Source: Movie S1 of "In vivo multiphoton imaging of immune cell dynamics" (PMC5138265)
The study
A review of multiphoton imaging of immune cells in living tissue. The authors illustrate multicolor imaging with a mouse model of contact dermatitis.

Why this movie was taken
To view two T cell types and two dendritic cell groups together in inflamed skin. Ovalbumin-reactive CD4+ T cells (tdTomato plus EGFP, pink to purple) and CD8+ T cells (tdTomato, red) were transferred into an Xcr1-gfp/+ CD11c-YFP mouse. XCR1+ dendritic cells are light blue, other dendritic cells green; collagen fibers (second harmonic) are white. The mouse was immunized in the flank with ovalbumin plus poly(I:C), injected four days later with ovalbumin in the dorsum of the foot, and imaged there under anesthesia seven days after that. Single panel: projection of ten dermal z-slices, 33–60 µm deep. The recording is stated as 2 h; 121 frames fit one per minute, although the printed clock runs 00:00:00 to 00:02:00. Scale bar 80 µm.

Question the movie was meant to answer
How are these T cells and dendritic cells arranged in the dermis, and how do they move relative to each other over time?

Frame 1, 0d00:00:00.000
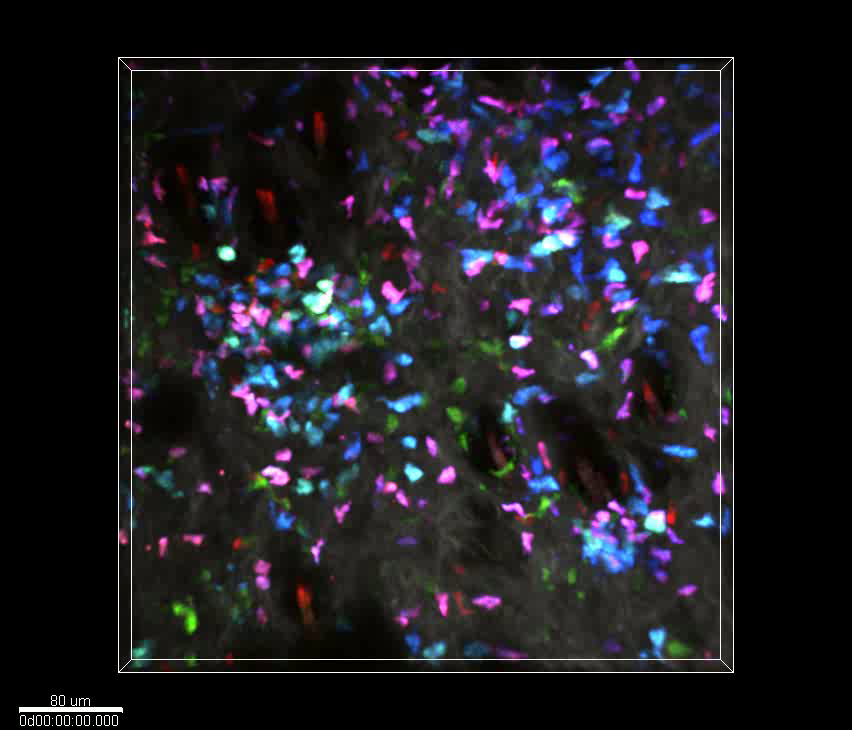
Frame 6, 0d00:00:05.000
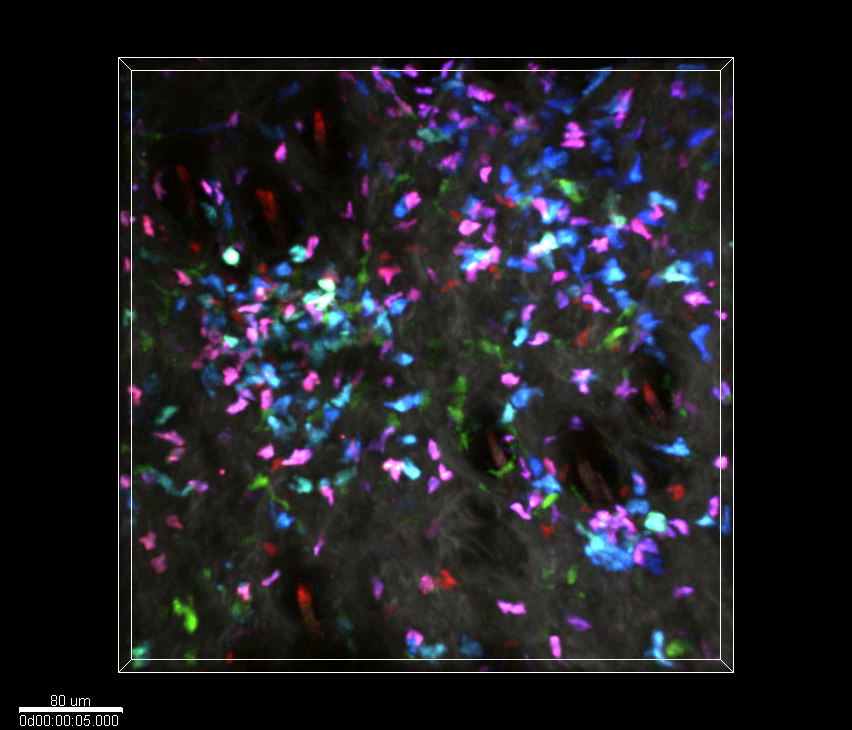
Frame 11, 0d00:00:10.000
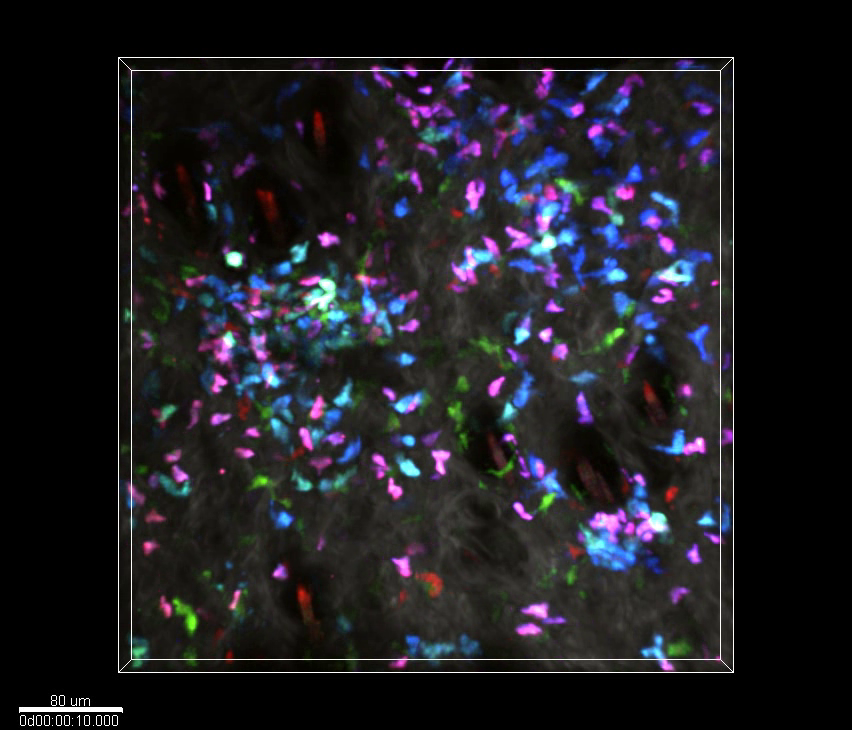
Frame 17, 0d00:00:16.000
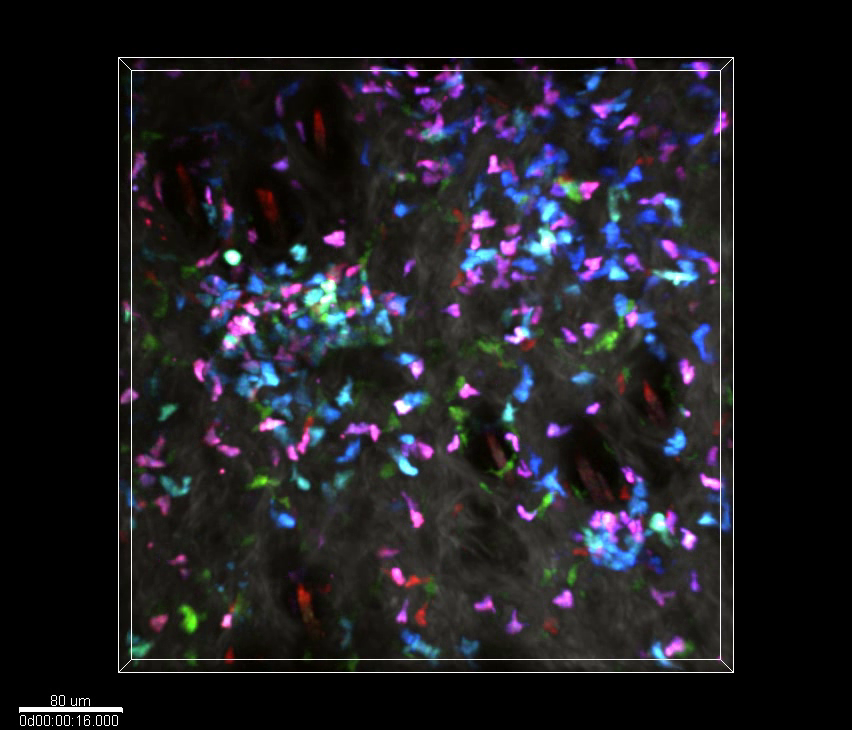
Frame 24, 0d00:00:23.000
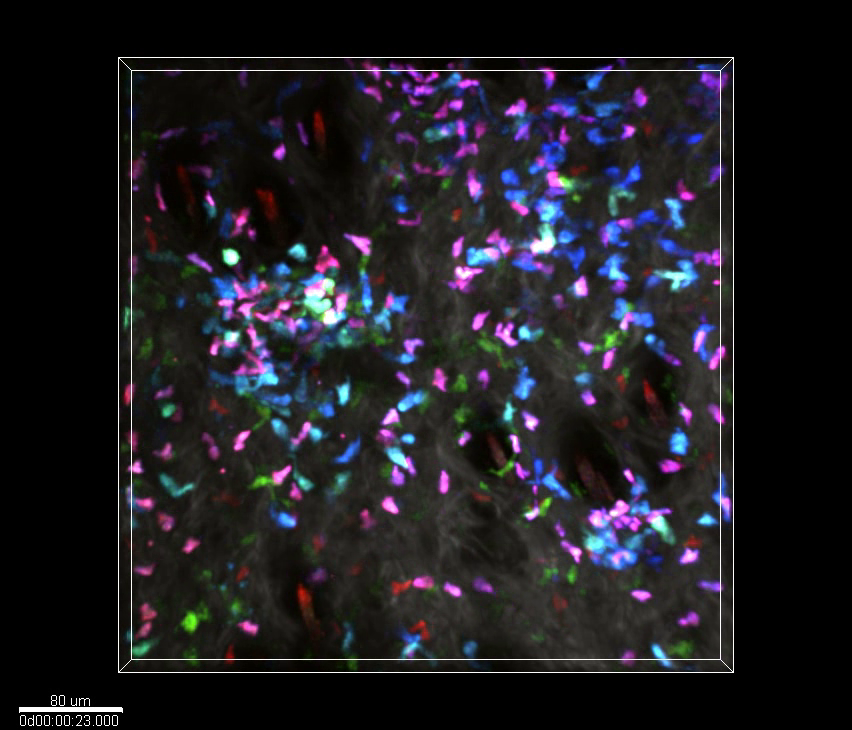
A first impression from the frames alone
Two follicle-side clusters in one field go opposite ways in CD4+ occupancy. Seen: CD4+ signal in the large aggregate grows denser, mostly from about 30-55 min and again late. By the earlier notes its area roughly doubles. The compact cluster is rich in CD4+ cells in the first hour and poor after about 100 min. Field total hardly changes by the notes. Established: skin leukocyte clusters are dynamic and depend on chemokine. Inference: each cluster has its own local lifetime, one growing while the other resolves, rather than the whole tissue following one time course. Net movement in depth could mimic this.

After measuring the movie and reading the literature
One skin immune cluster fills, another empties
In one patch of inflamed mouse skin, one of three immune-cell clusters gained helper T cells over two hours, a second small one lost most of its six to eight while keeping its dendritic cells, and a third did not change.

Tests that cannot be run come first: entry and exit through three-dimensional borders, deeper or intermediate slices, and other animals. What follows describes three clusters in one field of one mouse.

In this inflamed foot skin, helper T-cell content goes up in one dendritic-cell cluster, down in a second and nowhere in a third. CD4+ cover in the large upper-left aggregate rises from 9.3% to 16.7% and in the compact lower-right cluster falls from 8.6% to 2.6%, with the field nearly constant; all six threshold settings agree. Counting peaks instead of area gives the same signs but smaller changes, 20.4 to 31.1 and 6.2 to 2.6. The upper-right core stays near four cells. The large aggregate's late rise shows in area but not in peak counts. Landmarks move by only about 2 pixels. One collagen patch softens and magenta cells brighten somewhat, which could inflate the gain but not cause the loss.

Movie S2, a shallower slab of the same recording, shows CD4+ area at the upper-left rising about five-fold. Gains at two depths argue that the growth is not mere depth exchange between them, but this is no independent repeat. CD4+ cells do not gather above the small cluster while it empties; sinking below 60 um, or resting between the slabs, is untested.

Separate local lifetimes are only partly supported. The small cluster's dendritic-cell area falls about 9% and its radius does not change, so it loses T cells but is not seen to resolve. Its loss is six to eight cells falling to two or three, chosen after viewing. In non-overlapping windows elsewhere that started similarly rich, about 1 in 10 lose as much (0.28 of 2.8 per placement), and about 1 in 10 gain. Frames show motile cells leaving, crossing and re-entering. Ordinary turnover is therefore the favoured account of the loss, beside true accumulation at one aggregate. No transfer between the two was traced. Dendritic-cell area does not rise at the growing aggregate, although the paper tracks dendritic cells into it.

Fig. 1 shows the growing aggregate and T cells entering the epidermis; the emptying cluster is visible in panel a but unmentioned in the text read. PMC4866325 already reports CD4+ cells entering and leaving follicle clusters within an hour, and PMC12759086 reports T cells waning while dendritic-type cells persist, over weeks. What remains is one example of opposite net change in neighbours within two hours; its cause is untested.

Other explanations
Probabilities are for mutually exclusive main accounts of the contrast; with the 55% above they sum to 100%.
1. Distinct local time courses: UL growing, LR losing its T cells for a local reason beyond chance (about 20%). For: sustained fall; third cluster flat, so one gains, one loses, one stays. Against: about 6-8 cells, chosen after viewing; about 1 in 10 comparable windows do the same; LR is in the lowest 1.5% by absolute loss but only the lowest 5.9% by ratio; LR DC core unchanged, so true resolution is not seen.
2. Depth change of LR cells, out of the 33-60 um slab (about 18%). Upward into 12-21 um is not seen: CD4+ area there is 0-167 px per 10-frame mean, and 0-5 px in frames 41-100 while LR empties. Downward below 60 um, or between the slabs, is untested. For UL, depth exchange between the slabs is countered by gains in both.
3. T cells moving from LR to UL (about 4%). No path traced; about 0.3 mm apart.
4. Drift, bleaching or display scaling (about 3%). Opposite signs in one field and mostly stable landmarks argue against; brighter magenta and softer collagen in one patch argue slightly for.

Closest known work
Nearest, PMC4866325 (opened by passages): CD4+ T cells in clusters beside mouse hair follicles move fast and enter and exit during 45-60 min recordings (five movies, five mice), 'indicative of flux in the composition of the clusters'. Same: follicle-side clusters and exchange of cells. Differs: memory cells after HSV; no opposite net trends of neighbouring clusters in the passages read.
PMC12759086 (opened, cluster results): same skin area imaged over weeks; CXCL10+ clusters grow to day 12 then shrink, T cells wane, triple-positive cells (class II, CD11c, CXCL10) persist in the clusters. Same: T cells fall while dendritic-type cells stay. Differs: days to weeks, cluster measures pooled over the image.
PMC8426509 (review, opened by passages): dermal DC/T-cell clusters around vessels lasting hours in contact hypersensitivity; no comparison between clusters there.
PMC5138265 (source, opened): shows the UL gain.
PMC9218982 (Prizant 2021): not in the open collection, not read.
Left as new: only that two neighbouring clusters in one field differ in sign of net CD4+ change within two hours, seen once.

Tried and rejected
- Threshold choice as the cause: same signs in 6 of 6 settings and in peak counting, though with smaller changes.
- Drift, focus, bleaching: unlikely; the contrary measurements are listed in the observation.
- Epidermis-dermis exchange as the source of the UL gain: both slabs gain.
- LR cells collecting in the epidermis: not seen.
- LR dendritic core dispersing: radius unchanged.
- LR cells collecting in a ring around LR: ring 5.4 to 9.7-11.3 cell-equivalents in frames 51-70, then 4.2; compatible with outward exit, not tracking.
- My earlier claim of decline everywhere outside UL: weakened, because the third cluster is flat; overlapping rich windows end at median 0.71 but about 1 in 10 non-overlapping ones gain.
- Hair-shaft centroids as depth gauge, and a fixed bright cell as brightness standard: boxes contaminated or misplaced, not used.
- Literature searches for asynchronous neighbouring clusters: no closer match.

